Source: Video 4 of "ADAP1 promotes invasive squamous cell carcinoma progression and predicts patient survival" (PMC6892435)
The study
The authors study ADAP1, a GTPase-activating protein for the small GTPase ARF6, in squamous cell carcinoma, using mouse tumours, human tumour samples and cultured cells. Here they use primary mouse keratinocytes in a culture dish.

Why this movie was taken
It is the automated-tracking version of another movie (Video 2) of the same cells; a matching pair (Videos 1 and 3) shows control cells expressing only the nuclear marker. Cells carry lentiviral vectors that, with doxycycline, switch on wild-type ADAP1 and a nuclear red fluorescent protein (NLS-mRFP). The nuclear signal was used to follow cell position. Single panel: the nuclear signal appears white on black; magenta circles appear to mark objects picked by the software, and coloured lines are cell tracks. The paper does not explain the line colours, nor the fine white speckle at the image edges, which may be background. No clock or scale bar is visible; frame interval and total duration are not stated.

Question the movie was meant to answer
How do ADAP1-overexpressing cells move over time, in distance and speed, for comparison with control cells?

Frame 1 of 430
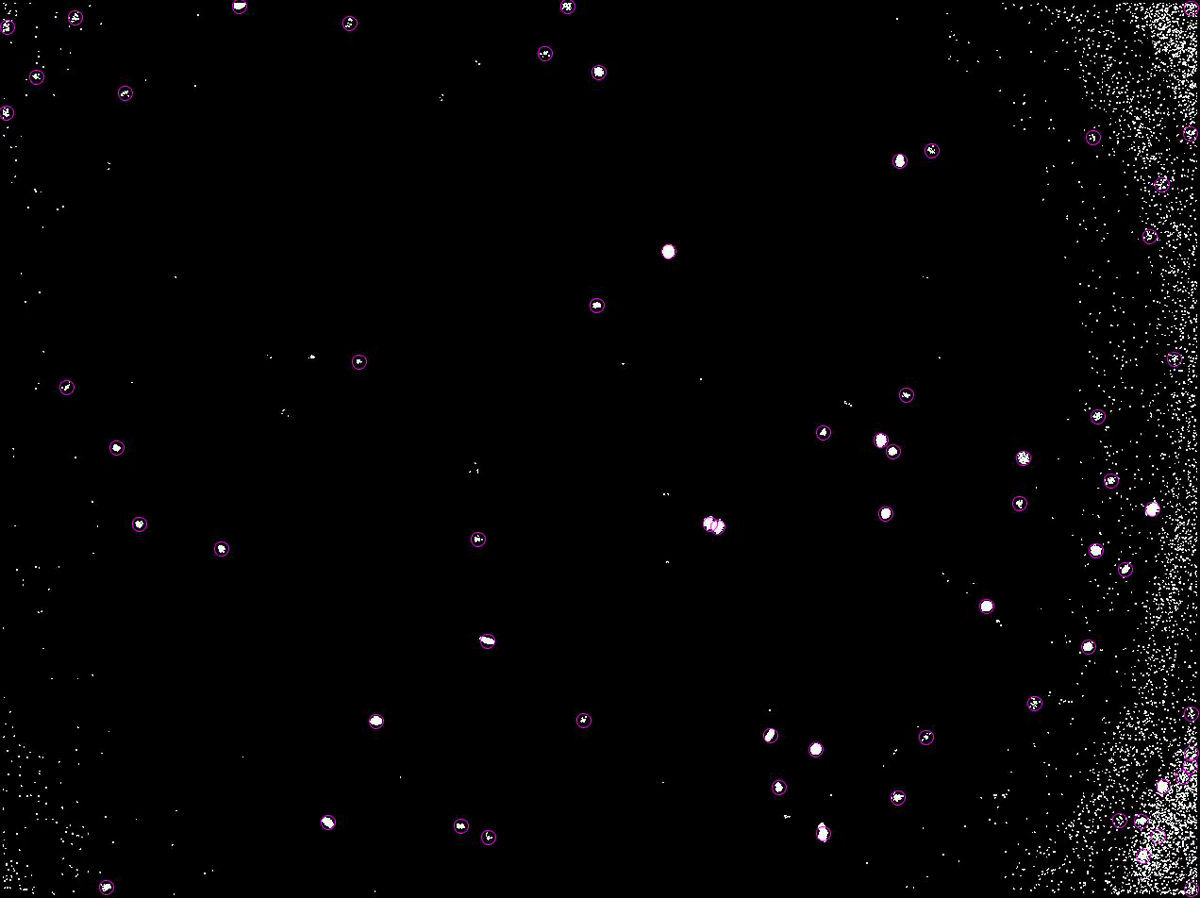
These are primary mouse keratinocytes, epidermal cells that crawl over a dish by pushing out actin-rich lamellipodia, gripping the substrate through integrins and releasing at the rear. In other cells, ARF6 supports this by switching between GTP-bound and GDP-bound states, guiding integrin recycling and cortical actin remodelling. ADAP1 speeds GTP hydrolysis on ARF6, and in heart muscle cells extra ADAP1 lowers surface β1-integrin [PMC6134004]. Extra ADAP1 could therefore slow movement by depleting active ARF6 or adhesion, or aid it by making ARF6 cycle or adhesions turn over faster. The movie tests the outcome in distance and speed, but not ARF6 activity itself.

Doxycycline has already induced NLS-mRFP, since labelled nuclei are present; wild-type ADAP1 should be induced too, but nothing here shows its level. The labelled cells mostly lie apart, yet the paired phase-contrast view (Video 2) shows many neighbours with little or no marker, so they are not alone. Some nuclei are solid and others broken into specks; the specks belong to whole nuclei with weak marker, near the detection threshold. The two touching nuclei near the centre share one broad, flat cell body in Video 2, so this is a binucleate keratinocyte. No tracks exist yet, so motility is still unknown, and circles within the edge speckle may not be cells.

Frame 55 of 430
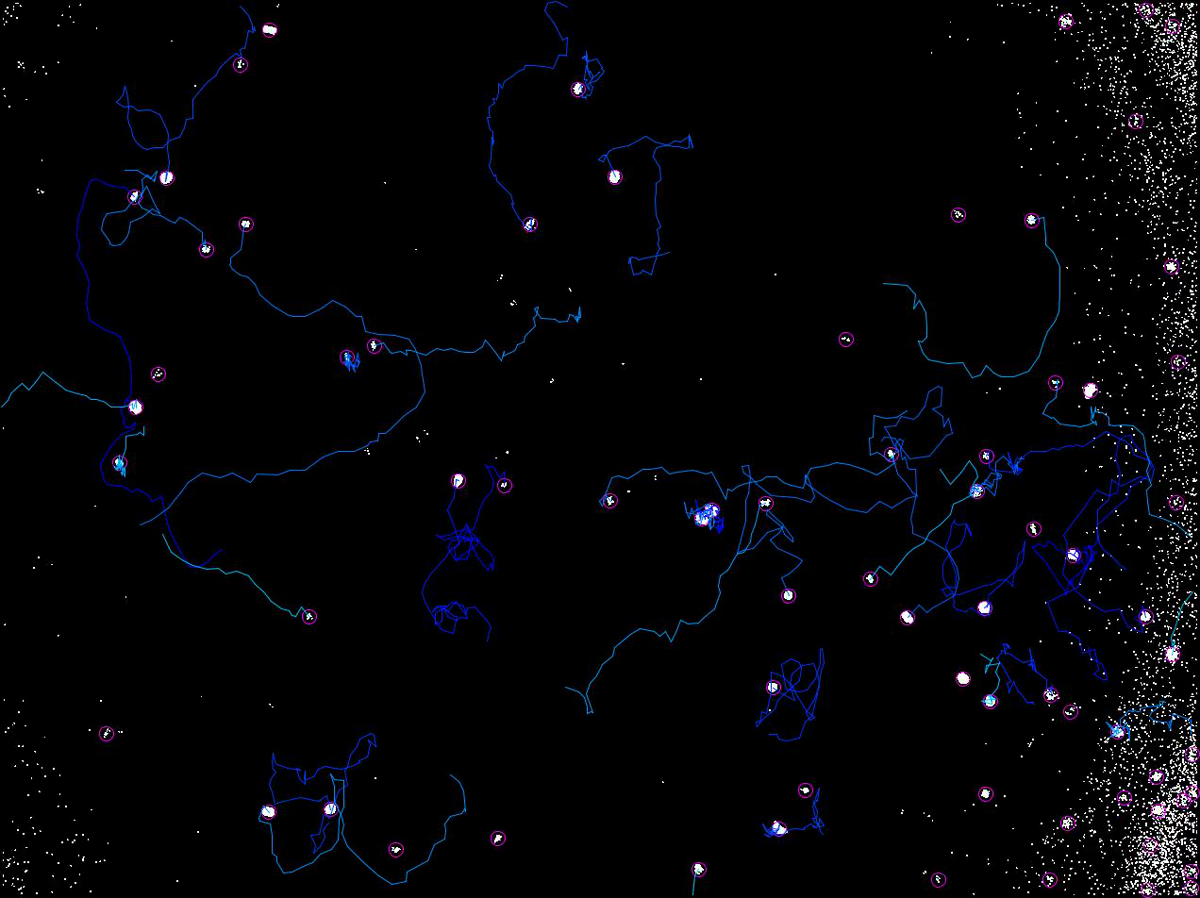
The keratinocytes are actively migrating, each on its own course, so overexpressing ADAP1 has not immobilised them. In this field a labelled cell moves a median of about 70 µm in an hour, against about 20 µm over the same period in the control field (Video 3), so the ADAP1 cells here outpace controls roughly threefold; one field each cannot show how general that is. Some keep their polarity for long stretches: one left-side cell travels dozens of nuclear diameters inward, then curves back on a wide arc, probably with a stable lamellipodium that turns gradually. Others, including one near the lower right, cover much ground in repeated loops but end close to where they began, so distance travelled and net displacement diverge. With no shared heading, this looks like individual wandering, not sheet migration or attraction to one source.

The binucleate cell near the centre stays in place, its two nuclei jostling and turning about each other within the shared cytoplasm, so nuclear motion here is not the same as cell travel. Some bright nuclei still lack tracks and many paths cross, so missed cells and identity swaps could distort distances. Line shade seems to follow when a track began, not its speed.

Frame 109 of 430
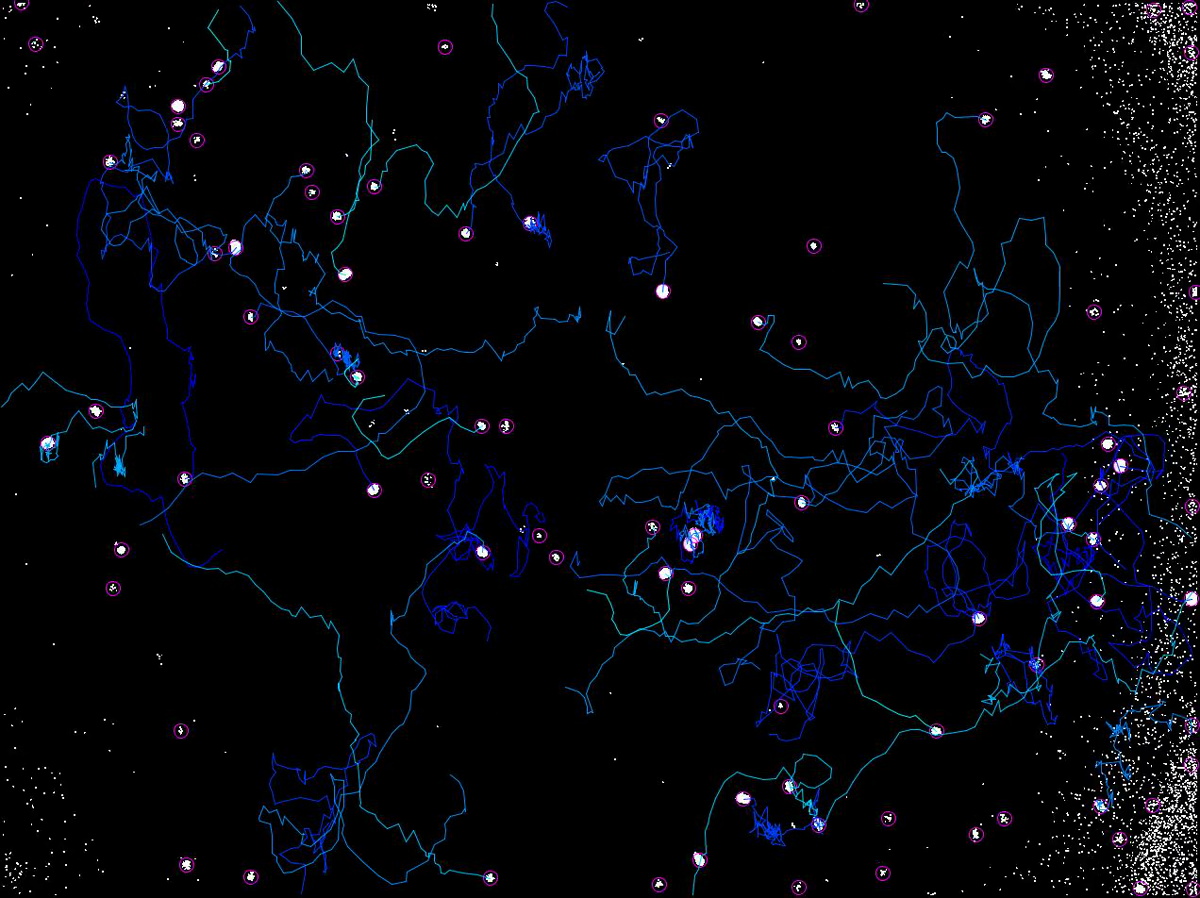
The keratinocytes keep crawling without slowing as a group, and individual cells now change mode. One cell in the upper middle ended a long run by frame 55 and has since only jostled within about a nuclear diameter or two, as if it lost a dominant front while its edge stayed active. Others keep polarity: one crosses from the lower right to the bottom-centre cells in roughly 18 frames, about an hour and a half. Both running and dwelling therefore remain possible with extra ADAP1, but the balance differs from controls: nearly still hours, with under 14 µm of net movement, make up about one in twenty here and about one in four in the control field.

Contacts are mostly brief. Two cells meet near the lower left, then one heads up and the other down, so they either passed or repelled each other; the tracker could have swapped them. Several cells gather near the right edge around frame 91, then loosen without forming a compact colony. The binucleate cell drifts about two nuclear diameters as a unit and, in the phase-contrast view, draws in to a compact disc with a clear rim all round, which fits an unpolarised, dwelling cell.

Cells entering from the top and bottom edges start late tracks, so total path lengths cover unequal times.

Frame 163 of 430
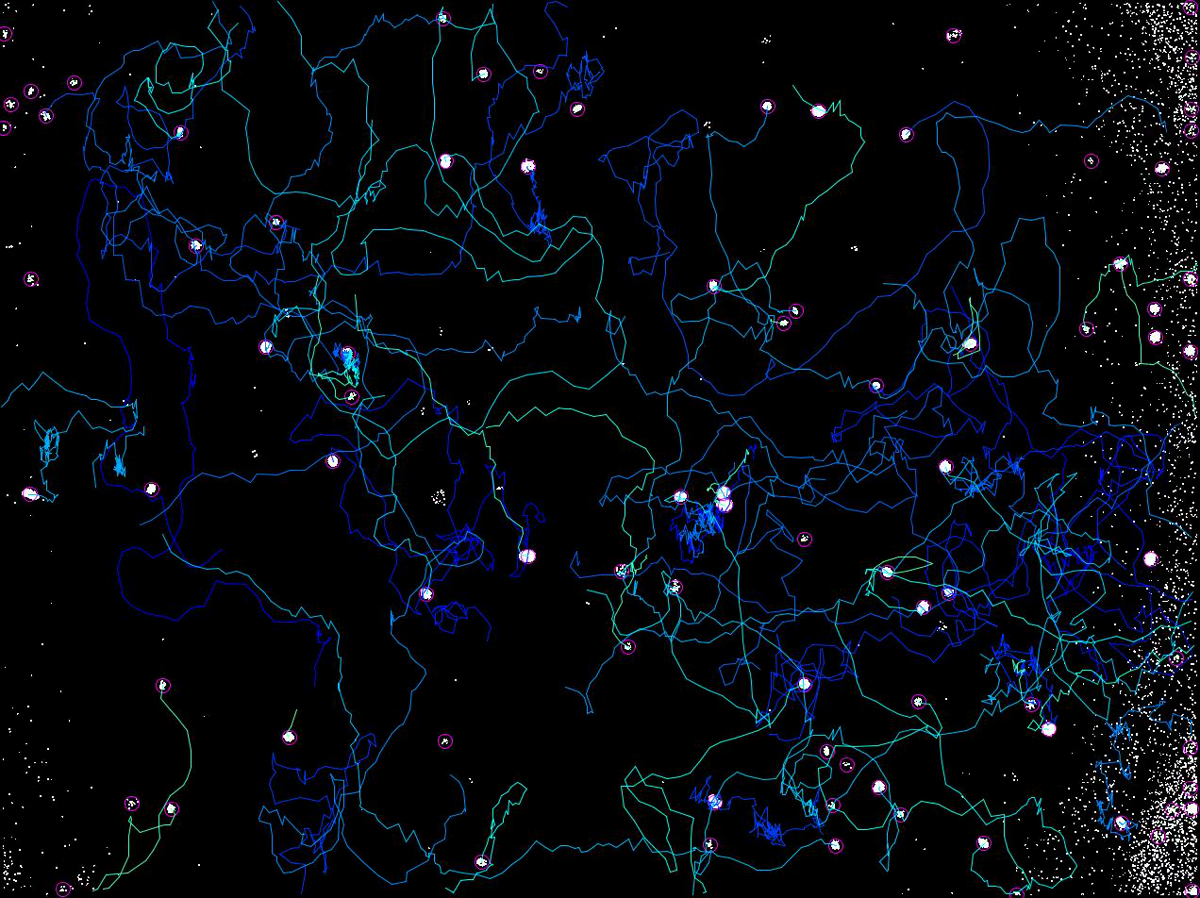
Slow or stationary keratinocytes are switching back into migration, so dwelling here is a reversible state and not a failure of motility. The binucleate cell stays put until about frame 127, then travels some 130 µm up and to one side by frame 145 before turning partly back. In the phase-contrast view it goes from a compact disc to a broader, spread shape over this run, and its two nuclei change from side by side to stacked inside one cytoplasm; probably one front became dominant and carried both. The upper-middle dweller also leaves its jostling zone, creeping steadily upward, perhaps because one protrusion has become dominant again.

Migration also stops for division. A bright cell runs inward from the right, then halts and rounds up by frame 148 with an enlarged, compact nucleus. Two daughter nuclei are present by frames 153–154, and the daughters respread and move apart within a few frames, about 15 minutes. ADAP1 induction therefore blocks neither mitosis nor rapid re-adhesion in this cell.

The gathering near the right edge has dispersed, which supports weak or brief adhesion there. The binucleate cell's run acquires a new track segment, so track counts and lengths need not match cells.

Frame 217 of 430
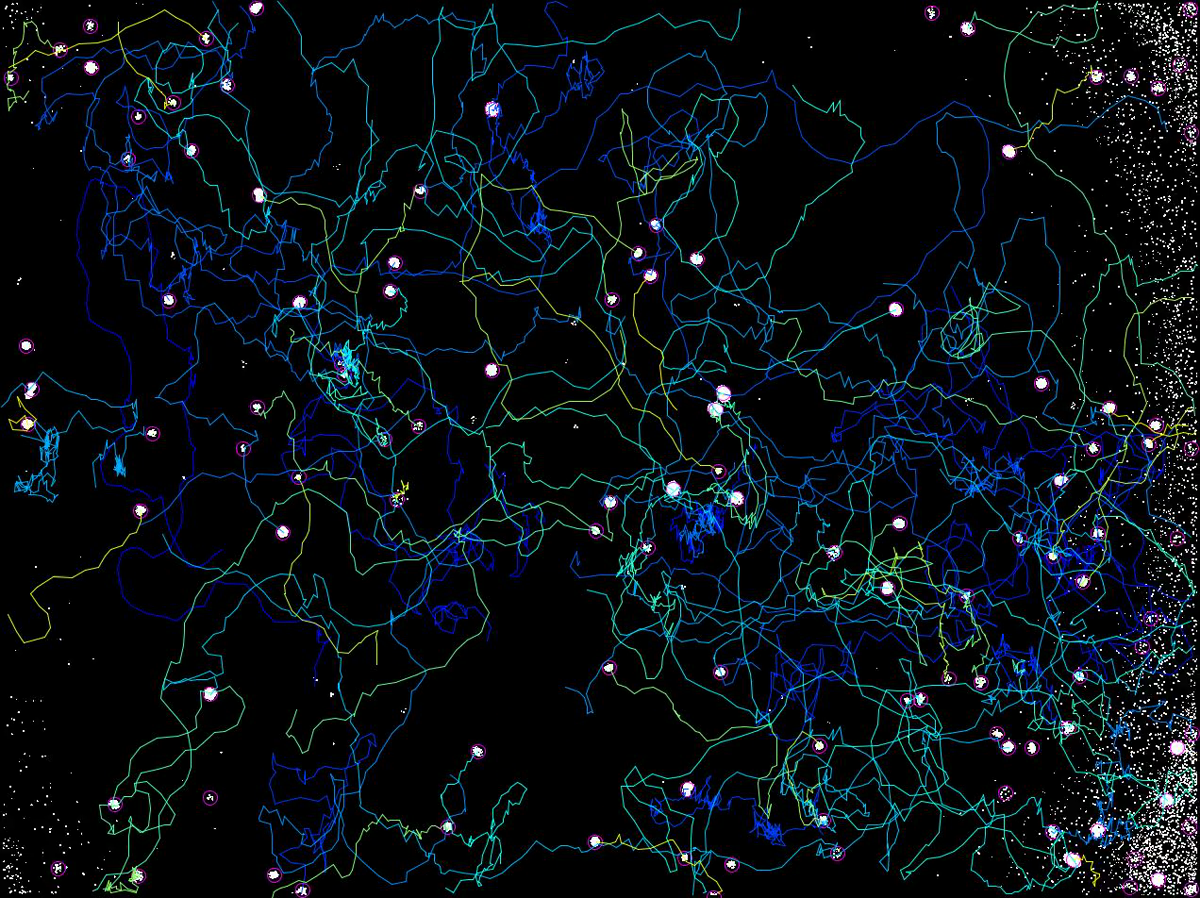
The keratinocytes still alternate between runs and pauses, so ADAP1 overexpression has left repolarisation intact through this interval. The binucleate cell dips slightly, then travels roughly seven nuclear diameters upward, mostly between frames 181 and 199, before pausing again. In the phase-contrast view small clear vesicles beside its nuclei give way by frame 217 to one round vacuole-like compartment about 20 µm wide, probably by fusion or swelling. The upper-middle cell continues its upward creep for about four diameters and slows near frame 208. Meanwhile a lower-left cell runs diagonally about ten diameters in nine frames, some 175 µm in 45 minutes.

Three nuclei to the right of the binucleate cell bunch closely at frame 181 and spread by 190, again suggesting weak, brief contact. Labelled nuclei are now more numerous. Some cells crawl in, including one from the left edge, and division adds others: in the lower right a weakly marked cell rounds up near frame 176 and two spread daughters replace it by 180. Marker rising above threshold may contribute too.

One fragmented nucleus near the middle-left is tracked late and drifts slowly; it belongs to a very broad, thin cell with weak marker, and shifting specks could move its estimated centre and inflate its measured speed.

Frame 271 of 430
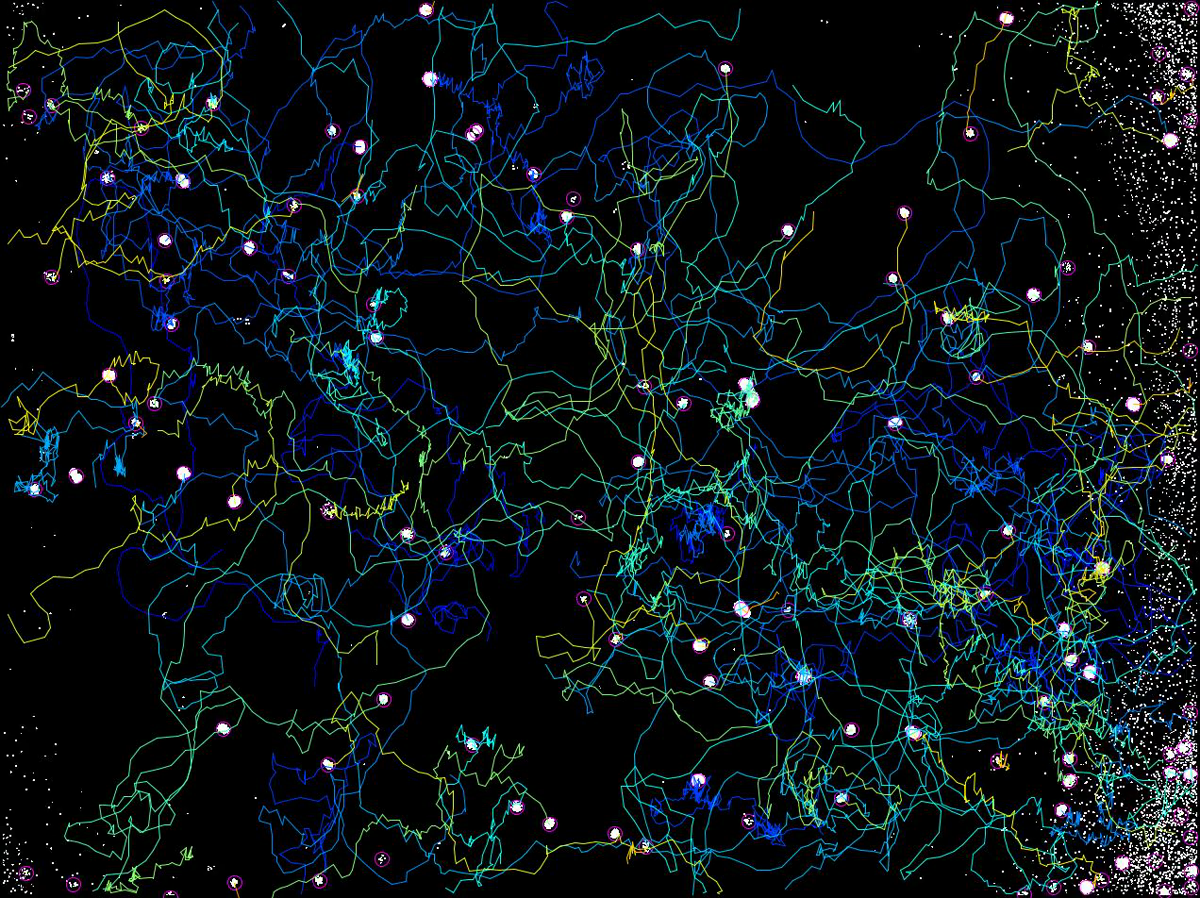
The keratinocytes stay motile but differ widely in mode, so the population is a mix of runners and dwellers, each able to change state. The binucleate cell has paused: its nuclei shift over only about two diameters. In the phase-contrast view its vacuole-like compartment meanwhile doubles in width to about 40 µm and presses both nuclei to one side, so growth of this compartment can move the tracked nuclei without the cell migrating. The upper-middle cell has restarted, creeping up and sideways some four or five diameters, mostly between frames 226 and 244, so its stop was another pause, probably ended by a newly dominant protrusion.

The fragmented middle-left nucleus also travels about five diameters on a jagged path. Shifting specks inflate its path length, but its net displacement is real: the phase-contrast view shows the whole cell, a thin sheet some 200 µm across, moving with it. Such enlarged, flat cells resemble differentiating keratinocytes, though no differentiation marker is imaged.

Near the right edge, three nuclei line up closely at frame 253, then spread again, consistent with weak adhesion. Below and right of centre, a nucleus that looks two-lobed by frame 262 sits in a single spindle-shaped cell, so it is an elongated or lobed nucleus and neither a fresh division nor two cells meeting. Circles crowding the lower-right speckle may not be cells.

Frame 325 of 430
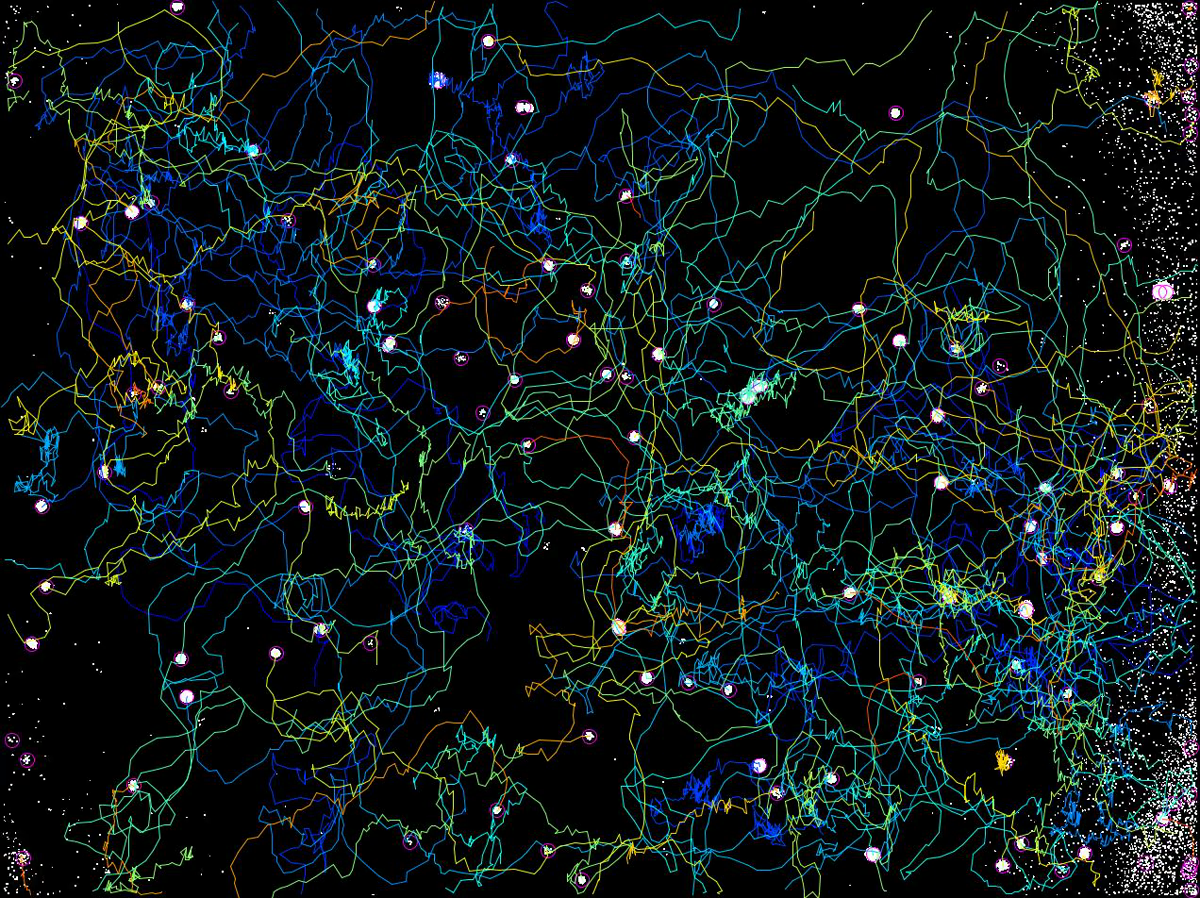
The keratinocytes sustain migration, and brightly marked cells keep the pace they had earlier. One probable runner enters along the lower-left edge and heads inward for about 20 nuclear diameters by frame 311, suggesting a persistent front; near frame 316 it passes another cell and its identity becomes uncertain. Near the left edge, by contrast, another cell mostly loops over a few diameters.

The nuclei of the binucleate cell shift two or three diameters sideways, then return by frame 325. In the phase-contrast view the vacuole-like compartment grows from about 40 to 70 µm while the nuclei pass round its rim, from its side to its top and over toward the far side. Part of this excursion is thus nuclei being displaced inside the cell, not migration of the cell. The upper-middle cell has paused again, jostling within about a diameter.

In the lower right, a dim, fragmented nucleus stays put while its track thickens into a knot. It is an intact nucleus in a thin cell more than 150 µm across, so a spread, dwelling keratinocyte and not debris; position jitter adds false distance. Cells like this make nearly still hours commoner than early in the movie. Yet another dim nucleus nearby travels about five diameters between frames 316 and 325, so weak NLS-mRFP does not itself mean immobility, and the marker does not measure ADAP1 directly.

